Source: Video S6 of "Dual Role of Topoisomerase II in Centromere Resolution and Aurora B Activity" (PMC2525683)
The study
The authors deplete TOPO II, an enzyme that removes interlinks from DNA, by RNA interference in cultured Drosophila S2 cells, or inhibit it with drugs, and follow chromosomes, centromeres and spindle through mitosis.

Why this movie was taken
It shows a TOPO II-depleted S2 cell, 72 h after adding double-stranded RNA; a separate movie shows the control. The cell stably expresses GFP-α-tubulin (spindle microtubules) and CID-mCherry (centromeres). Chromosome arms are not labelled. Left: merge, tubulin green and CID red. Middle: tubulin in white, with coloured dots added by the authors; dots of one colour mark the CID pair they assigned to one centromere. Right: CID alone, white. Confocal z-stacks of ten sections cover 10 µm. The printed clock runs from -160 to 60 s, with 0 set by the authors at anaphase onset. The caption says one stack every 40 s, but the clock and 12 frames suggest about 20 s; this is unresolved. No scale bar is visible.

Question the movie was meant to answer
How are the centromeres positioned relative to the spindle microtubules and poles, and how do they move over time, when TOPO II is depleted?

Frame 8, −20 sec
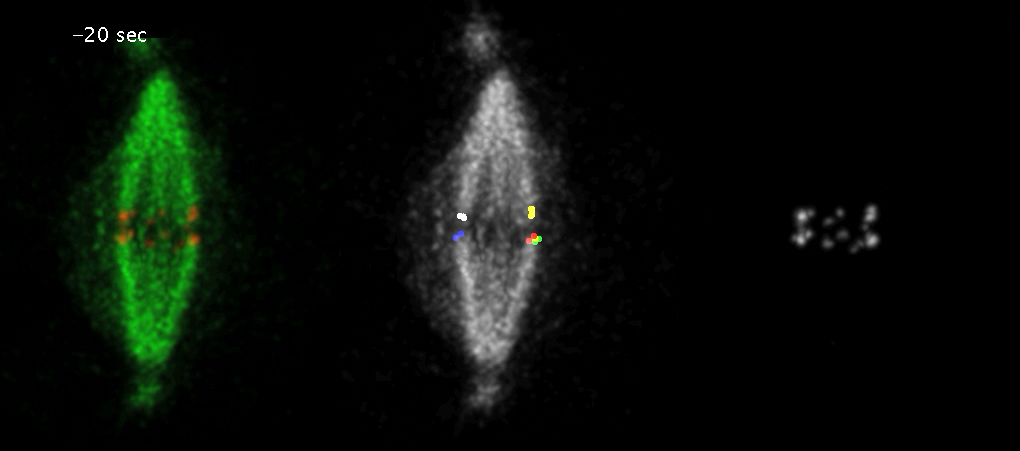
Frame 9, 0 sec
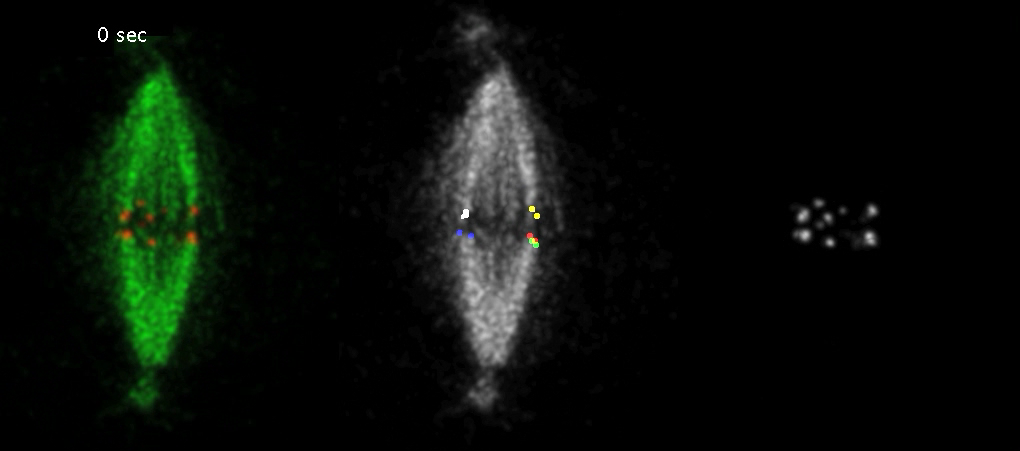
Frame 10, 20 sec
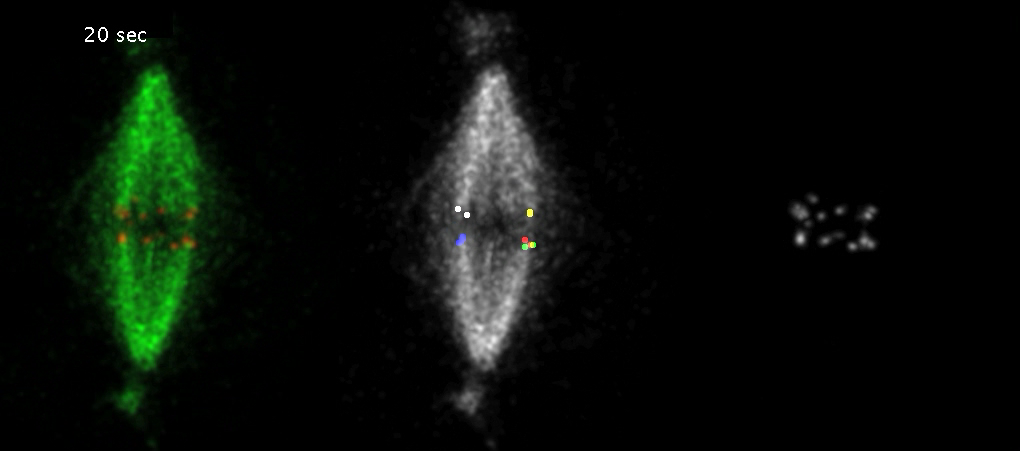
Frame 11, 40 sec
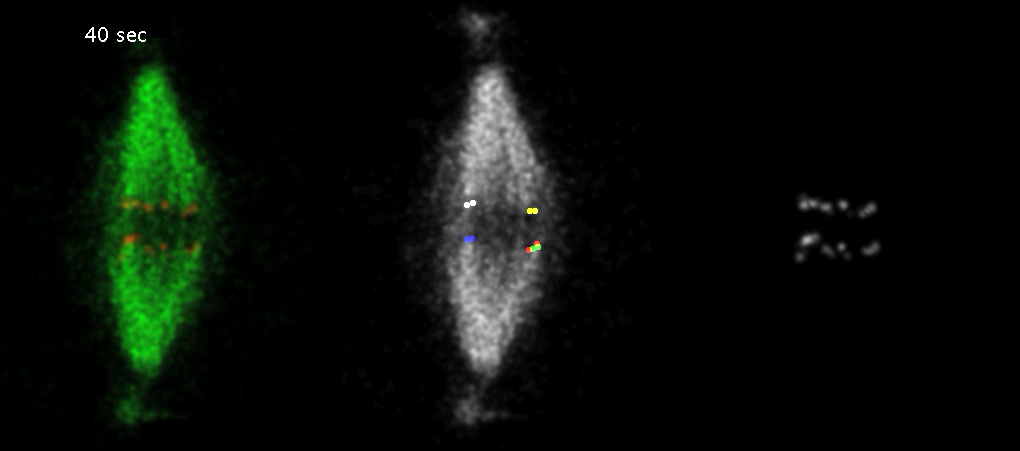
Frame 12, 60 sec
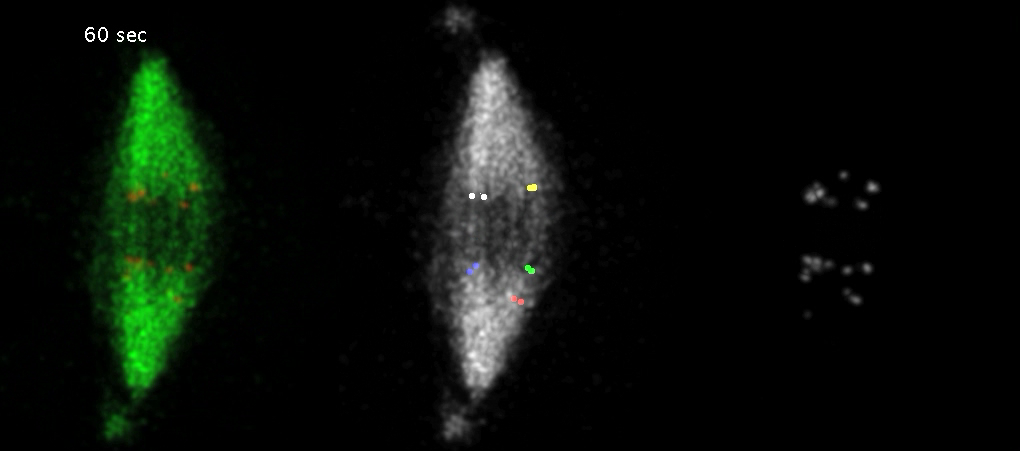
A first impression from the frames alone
Assigned sister pairs stay close after anaphase onset, when cohesin should no longer hold them. The frames show the two dots of most pairs staying next to each other from 20 to 60 s, while the facing rows move far apart. Only white looks modestly wider, at 20 and 60 s. It is established that cohesin cleavage at anaphase onset frees sisters. If these pairs are syntelic sisters, something else may keep them together: residual DNA interlinks (which TOPO II would normally remove), a shared k-fibre, or the absence of any force splitting them. If they are not sisters, closeness needs no linkage. Drosophila homologues often pair in somatic cells, so a same-side doublet could be two homologous or clustered centromeres going normally to one pole. This alternative would turn the authors' reading around, and the notes did not consider it.

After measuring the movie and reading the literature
One cell's centromere labels cannot prove joined sisters
In one fly cell lacking topoisomerase II the dots marking sister centromeres stay close after anaphase starts, as its authors reported, but about half of the dot pairs have only one visible centromere spot beneath them and at least one colour label jumps between centromeres, so this movie alone cannot show that sisters stay joined.

What could not be tested comes first. Nothing available identifies sisters: the movie has no chromosome-specific label and its z-stacks are not supplied. Automatic tracking was ambiguous, and lateral matching of the facing rows beat chance in only 2 of 9 frames. What follows concerns one cell.

The observation largely holds for the drawn dots. From 20 to 60 s the five pairs are 4-12 px apart while the facing rows separate from 24 px at onset to 86 px; white widens at 20 and 60 s. The underlying centromere signal is less certain: 7 of 15 label pairs have one CID peak nearby, and 3 of 5 pairs at 60 s are a single blob about as wide as an isolated spot. Those blobs are brighter than most others, which favours two merged centromeres.

Are close same-side neighbours special to depletion? The answer is mixed. Spacing is 1.34-1.42 spot widths here, 1.00-1.55 in control S1, but 1.70-2.92 in the three usable frames of S5, the control with the same markers. S5 was sampled later in anaphase, and S7 was unusable. By eye, labelled pairs stay close in depleted S4 but not in depleted S2. The first reader's refuting condition is therefore not met.

The label check gave a clearer result. Yellow follows an inner spot in frames 1-4, an outer one in frame 5, the inner again in frame 6, and the outer afterwards, although the outer spot was already bright and unlabelled in frame 4. Red probably moves to the outer lower blob too. By hand linking, the outer upper and lower spots face each other and then part to 80 px. They may be ordinary bi-oriented sisters. Against this, red leaves the blob shared with green at 60 s, as if two doublets were there, and spot counts are 7 against 10.

The source paper reports co-segregation in this very cell (Fig 3B) and plots sister distance only to about onset (Fig S3C). Its attachment assay, RAD21 codepletion and satellite FISH support nondisjunction independently. Its Fig S1 also shows diplochromosomes and homologue clusters at 96 h, leaving the homologue alternative open but untested here.

The closeness is the authors' own result. The mechanism, whether DNA linkage, shared fibre or neighbouring homologues, is untested. The only addition is a caution: in this cell at least one of five hand labels changes centromere.

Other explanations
A. Syntelic sisters held by residual DNA linkage (the authors). For: collapsed-spindle assay, 78% amphitelic in controls against 65% syntelic when depleted; nondisjunction persists with RAD21 codepletion (text); dodeca-satellite FISH shows unseparated centromeres in anaphase only when depleted; S5 looser and labelled blobs brighter. Against, for this cell only: label switching and facing spots that part. Probability that most labelled pairs here are sisters: 0.4. The paper's general claim is not refuted.
B. Syntelic sisters with a shared k-fibre or no splitting force, no DNA linkage. Cannot be separated from A by this movie; 0.1.
C. Homologues, clustered centromeres or diplochromosomes going normally to one pole. For: Fig S1 reports four dodeca regions (60%, n=60, at 96 h) and homologue clusters in depleted cells. Against: this cell is at 72 h and the authors say most analysed cells were not extensively polyploid. Not tested here.
D. Drift or panel misregistration: excluded, offset constant in 12 of 12 frames.

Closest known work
Opened: PMC2525683 (source). Same: this cell, same-pole co-segregation, sister-linkage reading. Different: no check of its labels against the raw spots in the passages read. Left as new: only that check.
Not opened, search openings only: PMC4207652 (fly Top2 alleles; content on same-pole sisters unread); PMC4686863 (avian cells, ICRF-193 with PICH loss, sister non-disjunction in anaphase); PMC1820851 (human centromere cohesion without cohesin). A paper on Topo II and homologue pairing in fly cells is a lead from memory; the search did not return it.

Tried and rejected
Automatic linking with and without drift correction: different chains, not used as support. Row mirror test, frames 4-12: p = 0.106, 0.088, 0.056, 0.096, 0.018, 0.224, 0.688, 0.026, 0.296; inconclusive. Control neighbours: S5 frames 24-26 mis-split and discarded; S7 discarded because background peaks enter the crop. My first draft used S7 and omitted the looser S5 frames; both are corrected. No scale bar, so no micrometres; depth is lost in the projection.

